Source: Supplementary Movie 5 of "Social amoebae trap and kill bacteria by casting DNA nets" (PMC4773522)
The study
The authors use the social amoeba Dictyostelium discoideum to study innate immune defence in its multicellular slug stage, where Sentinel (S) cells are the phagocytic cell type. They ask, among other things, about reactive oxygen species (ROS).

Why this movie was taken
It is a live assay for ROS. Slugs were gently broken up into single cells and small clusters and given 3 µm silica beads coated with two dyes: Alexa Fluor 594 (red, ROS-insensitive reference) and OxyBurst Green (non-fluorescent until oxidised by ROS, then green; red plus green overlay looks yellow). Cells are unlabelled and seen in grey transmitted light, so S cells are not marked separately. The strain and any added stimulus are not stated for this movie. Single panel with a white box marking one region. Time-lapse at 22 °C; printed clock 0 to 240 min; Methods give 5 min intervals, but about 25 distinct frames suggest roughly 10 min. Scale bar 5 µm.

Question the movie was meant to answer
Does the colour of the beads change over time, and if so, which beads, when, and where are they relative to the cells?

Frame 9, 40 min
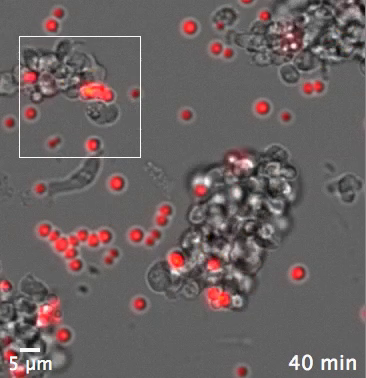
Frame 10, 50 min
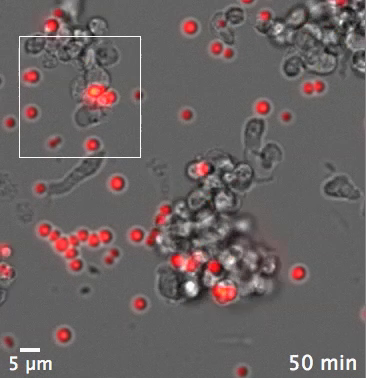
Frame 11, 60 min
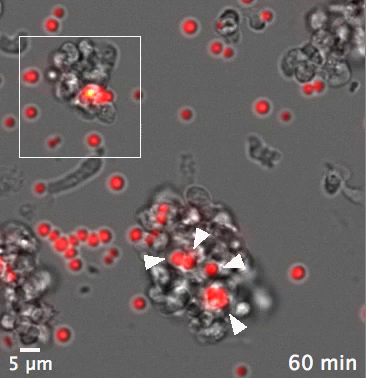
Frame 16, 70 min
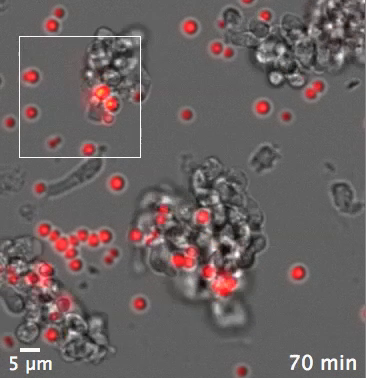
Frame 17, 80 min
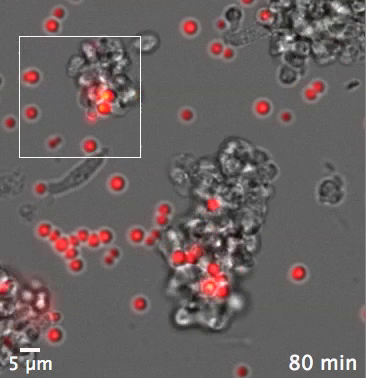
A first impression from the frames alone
Individual beads seem to light up and go dark again without moving. A left-margin bead shows signal at 40 min but not at 50 min. The bead above the tight cluster looks dark at 80 min, lit at 90, weaker at 100, dark when bare at 110-130 and lit again at 140. The inner left-margin bead is lit at 100 min and dark at 110. In each case a bead stays at almost the same place, so the earlier explanation that an oxidised bead was swapped for another is less attractive. Oxidised dye should not revert. Because these beads go dark when uncovered, light focused by overlying cells, or cell-associated green fluorescence, is the leading guess. Acid quenching inside a cell would predict the opposite on release. Early 'responses' under cells may therefore be partly optical, whereas the inner left-margin bead, still lit while bare at 210-240 min, looks genuinely oxidised.

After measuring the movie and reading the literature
Bead blinking is probably a display cut-off effect
Beads carrying a dye that turns green when oxidised seem to flash and go dark again near slug cells, but the early flashes cannot be tied to one bead, and the later ups and downs ride on a lasting rise and often come with a brighter reference dye, which points to imaging and display rather than to reversible chemistry.

What cannot be settled comes first. Raw channels, z-stacks and non-oxidisable 3 um beads are not available, and my own measure of cell cover did not predict the brightening: 5 of 11 covered frames and 4 of 7 less-covered frames of three fixed beads showed excess green. I therefore do not claim that overlying cells cause it.

The flashes themselves are real displayed green. Subtracting blue from green removes the transmitted light, leaving cells near zero, and all four named flashes remain. That the same bead lit and darkened is not established for any of them. At 40 min the left-margin bead is a blob with about 1.6 times the area and 1.5 times the red of the frames before and after, as two overlapping beads would give. The upper bead has a touching neighbour at 90 and 140 min. The inner left bead at 100 min shows no such enlargement.

After 110 min the beads can be followed. All three are dark at 110-130, light up when cells return, and all three are still lit when bare at 210-240; the upper bead is lit in 10 of 10 frames from 150 min. The first reader credited only the inner left bead. The end state agrees with the paper's lasting oxidation, though only three beads were counted here.

Reversible excess does exist: 9 of 18 frames at 150-200 min in these three beads, 0 of 6 in a fourth. The ROS-insensitive red dye was raised by at least 8% in 6 of the 9 excess frames and in 0 of the 9 others. This favours overlap, focus or light path over chemistry. Two cases speak against it: the upper bead at 140 min, and a chain bead at 160 min, brightened without a clear rise in mean red, although red is partly saturated.

Small changes can look like switching because the display hides weak green. The paper's plot (three beads per group) has free-bead green reaching about half the phagocytosed value, while free beads look red in the movie. With assumed cut-offs, gains of 1.2-1.8 would suffice; this step is inference.

Movie 2's dye-stable beads show no average change under cells (29 positions, median ratio 0.99), but 3 of 5 inspected positions brighten reversibly, possibly through stacking. That the beads stayed dark under cells earlier (7 of 7 and 6 of 7 frames) does not refute light focusing, since focusing below a cut-off would be invisible too.

Verdict: real flicker, probably a display and imaging artefact with bead confusion (about 65%); cause untested. The paper does not discuss it. Onset of yellow in this movie should not be read as onset of oxidation.

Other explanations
(1) Different or overlapping beads: well supported for L1 at 40 min, plausible for U at 90 and 140, not shown for L2 at 100. About 60% that it contributes; overlaps with the best explanation. Cannot explain late reversals in separable beads.
(2) Light focused by overlying cells (first reader's lead): about 25% as a main contributor. For: 3 of 5 inspected reversible cases in Movie 2; the four named flashes have cells over or beside them. Against: cover does not predict excess (5 of 11 vs 4 of 7); Movie 2 median ratio 0.99. Not decisive: U dark in 7 of 7 covered frames at 20-80 min and L1 dark in 6 of 7 at 40-100, because focusing below a cut-off would also look dark.
(3) Green background of cells alone: under 5%; displayed G-B over cells is about 0. Sub-cut-off haze adding to a near-cut-off bead is not excluded.
(4) Reversible chemistry or dye environment (pH, re-reduction, bleaching): about 8%. For: U at 140 and S at 160 brighten without clear red rise. Against: red co-variation in most other excess frames, lasting signal in bare beads. Not testable at 10-min sampling.
(5) Compression noise alone: rejected; flashes 42-92 against about 8-9.

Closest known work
Nearest: PMC4773522 (source, opened): same movie; lasting oxidation and wavering red are plotted; flicker is not discussed. Left as new: only that the apparent blinking in the movie is explainable by cut-off, overlap and imaging, a technical note.
PMC5624998 (opened, passages): OxyBURST zymosan plus a reference fluorochrome in blood phagocytes; same dual-dye idea, rising signal, reference not rising; flow cytometry, no single-bead reversal.
PMC12444860 (opened, passages): neutrophil phagosomes with pulsing PI3K reporter, including around beads; genuine pulses, but a different reporter and cell, minutes scale.
PMC5758549 (opened, passages): review of Dictyostelium defence and S cells; no bead blinking in the passages.
Eight searches were run; the lensing search returned no cell-over-bead case.

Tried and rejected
Transmitted-light leakage: rejected, flashes remain in G-B. Cell cover as predictor: came out negative; covered string beads also show no general gain, maximum 43 covered and 44 bare. Positive control: boxed pair rises from 16 to about 200-229 on the same measure. Discarded: early L2 tracks that jumped to L1, and mis-seeded bare-bead tracks before 50 min. Red summed within 10 px includes touching neighbours, so it shows overlap or contact, not bead number. Movie 2 is confounded by trapped extra beads. Bead S sits in a touching chain, so is not isolated.

